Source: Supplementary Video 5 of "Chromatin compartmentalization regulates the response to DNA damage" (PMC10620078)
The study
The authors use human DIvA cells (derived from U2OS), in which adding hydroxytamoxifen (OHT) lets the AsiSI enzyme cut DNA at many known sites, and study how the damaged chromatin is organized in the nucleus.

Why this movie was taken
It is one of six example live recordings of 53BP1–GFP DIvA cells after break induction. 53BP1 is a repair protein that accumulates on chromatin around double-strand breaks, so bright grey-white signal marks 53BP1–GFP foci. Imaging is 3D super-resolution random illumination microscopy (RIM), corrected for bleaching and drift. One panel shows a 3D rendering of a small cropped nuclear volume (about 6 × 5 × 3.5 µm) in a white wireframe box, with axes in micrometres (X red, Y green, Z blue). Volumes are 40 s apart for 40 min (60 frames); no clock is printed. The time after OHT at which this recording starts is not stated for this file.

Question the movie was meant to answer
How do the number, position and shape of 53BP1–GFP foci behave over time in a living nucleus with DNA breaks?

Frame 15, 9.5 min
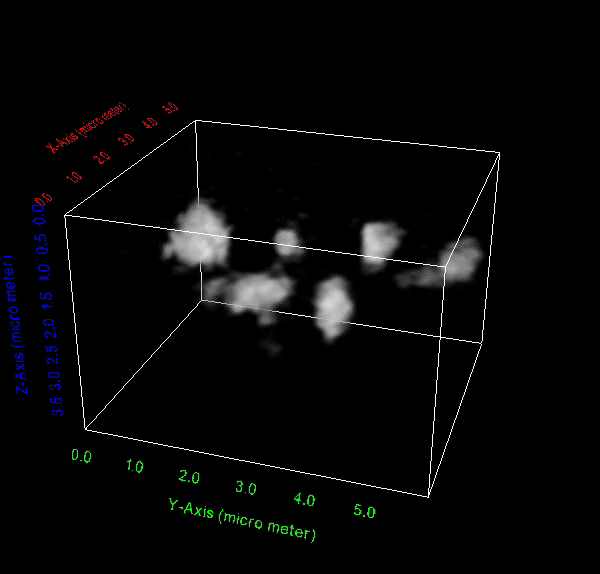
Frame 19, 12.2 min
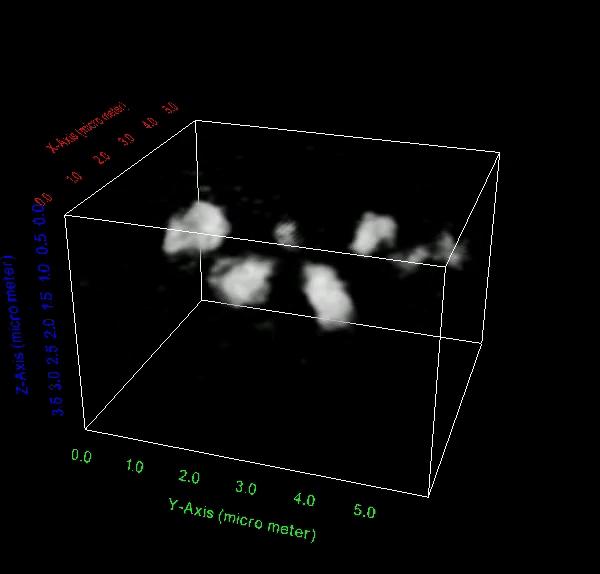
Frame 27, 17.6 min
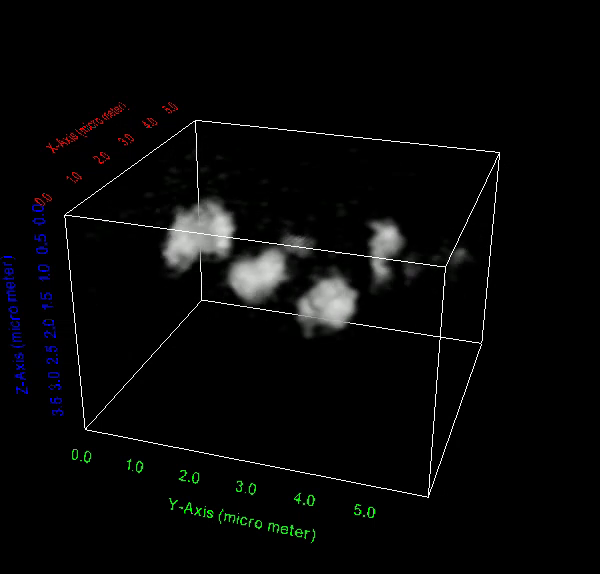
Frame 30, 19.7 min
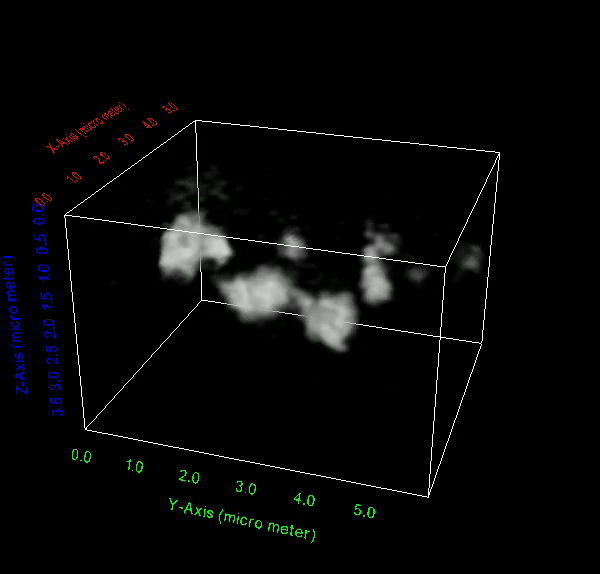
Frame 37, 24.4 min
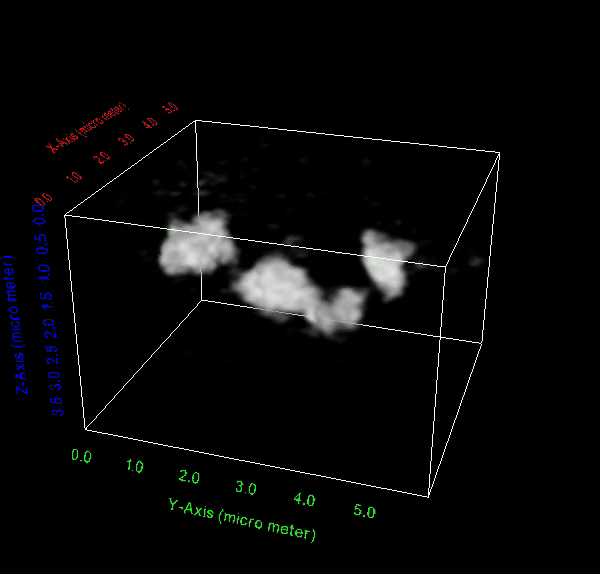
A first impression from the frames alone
Faint, short-lived 53BP1 specks at nearly the same projected place about 17 min before a prominent domain forms there. Seen: a dim, isolated wisp of 53BP1 lies under the lower body at 8.8, 9.5 and 10.8 min, and a fainter one is nearby around 14.2 to 16.9 min. The site then looks empty until the lower domain is distinct at 27.1 min. The 9.5 min wisp and the 28.5 min focus lie within a few tenths of a micrometre of each other in projection. The notes treat this domain as appearing from nothing. Inference: the chromatin may have been weakly marked or repeatedly cut and resealed by AsiSI, loading 53BP1 below the focus threshold several times before a full domain formed. That would be a nucleation history rather than a single fresh break. Chance overlap in depth, stray fragments of the body above, or a focus moving at the crop edge could look similar.

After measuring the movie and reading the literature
Faint 53BP1 specks beneath one repair body
In one movie, faint pieces of the repair protein 53BP1 come and go beneath one repair body for about ten minutes, but whether they have anything to do with a bright focus that later appears close by in the flat view cannot be told, and six other new foci showed no clear forerunner.

53BP1 coats chromatin around double-strand breaks, so a faint speck where a bright focus later forms might be an early trace of that break. Two tests this idea needs cannot be run: depth cannot be read from one rendered view (each line of sight crosses about 3 um of the box), and one 53BP1 channel cannot show cutting or resealing.

The specks themselves are real. They are seen in nine frames between 14 and 26, below the lower body, while control discs in the void stay almost black. The site is then nearly empty from frame 27 to 39. A sliver appears at frame 40 and becomes a large focus by frame 43.

If both lie at one depth, most specks are 0.2-0.5 um from the later focus, and one is 0.7-0.8 um away. They do not converge on it. Positions at a matched distance from the bodies collect specks nearly as often: 2 of 30 frames within 20 px against 1.3-1.5 expected, p=0.20; 7 of 30 within 30 px against 2.5-2.8, p=0.13-0.14. One measurement goes the other way: directly beneath the bodies, specks are almost confined to columns beside the later focus. That is a single cluster in a single episode, so it shows localisation, not a forerunner. Six other new foci, one in this movie and five in Videos 4 and 6, have no excess of earlier specks (0 of 6). Videos 1-3 were viewed only by eye.

My preferred account, about 50%, is loose material from the body above. A plume on its underside precedes the specks, and in frames 15, 16 and 18 a strand joined to the body points toward them. But when each speck was tested, none of nine was joined to the body at a usable level, and sideways motion was not shared. An independent small 53BP1 cluster is therefore a strong rival, about 30%. Weak early loading of the same chromatin is about 10% likely. The late focus may also have moved in from outside the crop.

The source paper uses these movies for slow, irregular fusion and has nothing on precursors in the passages and figures opened. The nearest work opened, PMC12461648, describes shape-changing 53BP1 foci and cites rare fission. What remains new is one projected near-coincidence, of low interest without the raw volumes.

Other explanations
1. An independent small 53BP1 cluster or weak break near the body, unrelated to the later focus: about 30%. For: 9 of 9 specks detached, little shared sideways motion. Against: plume and strands.
2. Nucleation history (weak marking, or repeated cutting and resealing, of the same chromatin): about 12%. For: real, localised signal 0.2-0.5 um away in projection for most specks; underside null. Against: p 0.13-0.20, about 9 min near-empty interval, no convergence, 0 of 6 other events, depth unknown. No test of cutting or resealing is possible with one 53BP1 channel.
3. Reconstruction or display artefact: about 8%. RIM stripes occur at f43 and f48 but not at speck frames; the render threshold may hide continuity.
Separate point: the late focus could have entered through a crop face or moved in; no flat cut face is visible but depth cannot be read, so 'appears from nothing' is unproven.

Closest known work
PMC12461648 (opened, passages) is nearest: live super-resolution of 53BP1; 'amorphous' foci are irregular, mobile and change shape, and it cites frequent fusion and rare fission. Same: ragged, changing 53BP1 bodies. Differs: RPE1 cells, replication stress. What is left as new is only a projected near-coincidence with a later focus in one event.
PMC10620078 (source, opened): same cells and movies; slow irregular fusion; no precursors.
PMC5855741 (opened, passages): 53BP1-GFP in U2OS; its introduction says small foci appear and disappear fast; radiation, one focal plane.
PMC7666136 and PMC7924958 (abstract openings in search only): 53BP1 dimer recruitment at single breaks; yeast Rad52 foci. Neither opening states a precursor.
Searches found no report of sub-threshold 53BP1 before a full focus at the same site; they cover open titles and abstracts only.

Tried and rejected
First precursor test counted static box-line residue as specks: it gave 9 of 9 hits (p=0.07) for the right focus in Video 5 and 20 of 22 (p=0.20) for a focus in Video 4. Listing the hits showed one fixed blob each, at (308,316) and (262,344); after removal they are 0 of 9 and 1 of 22. All p values quoted are; null positions are not independent, so they are rough.
First connectivity test caught the strand or body edge instead of the speck in several frames; a check measured each speck. At f22 a check's search window slid off the speck toward a brighter neighbour, so its position (289,313) is unreliable. 
Depth from the box geometry: only a line of sight. Video 4 as a second view: different foci; frame 48 is the most striped frame in both, but the stripe index is otherwise uncorrelated (r=0.06), so whether Videos 4 and 5 share a recording is open and they may not be fully independent.

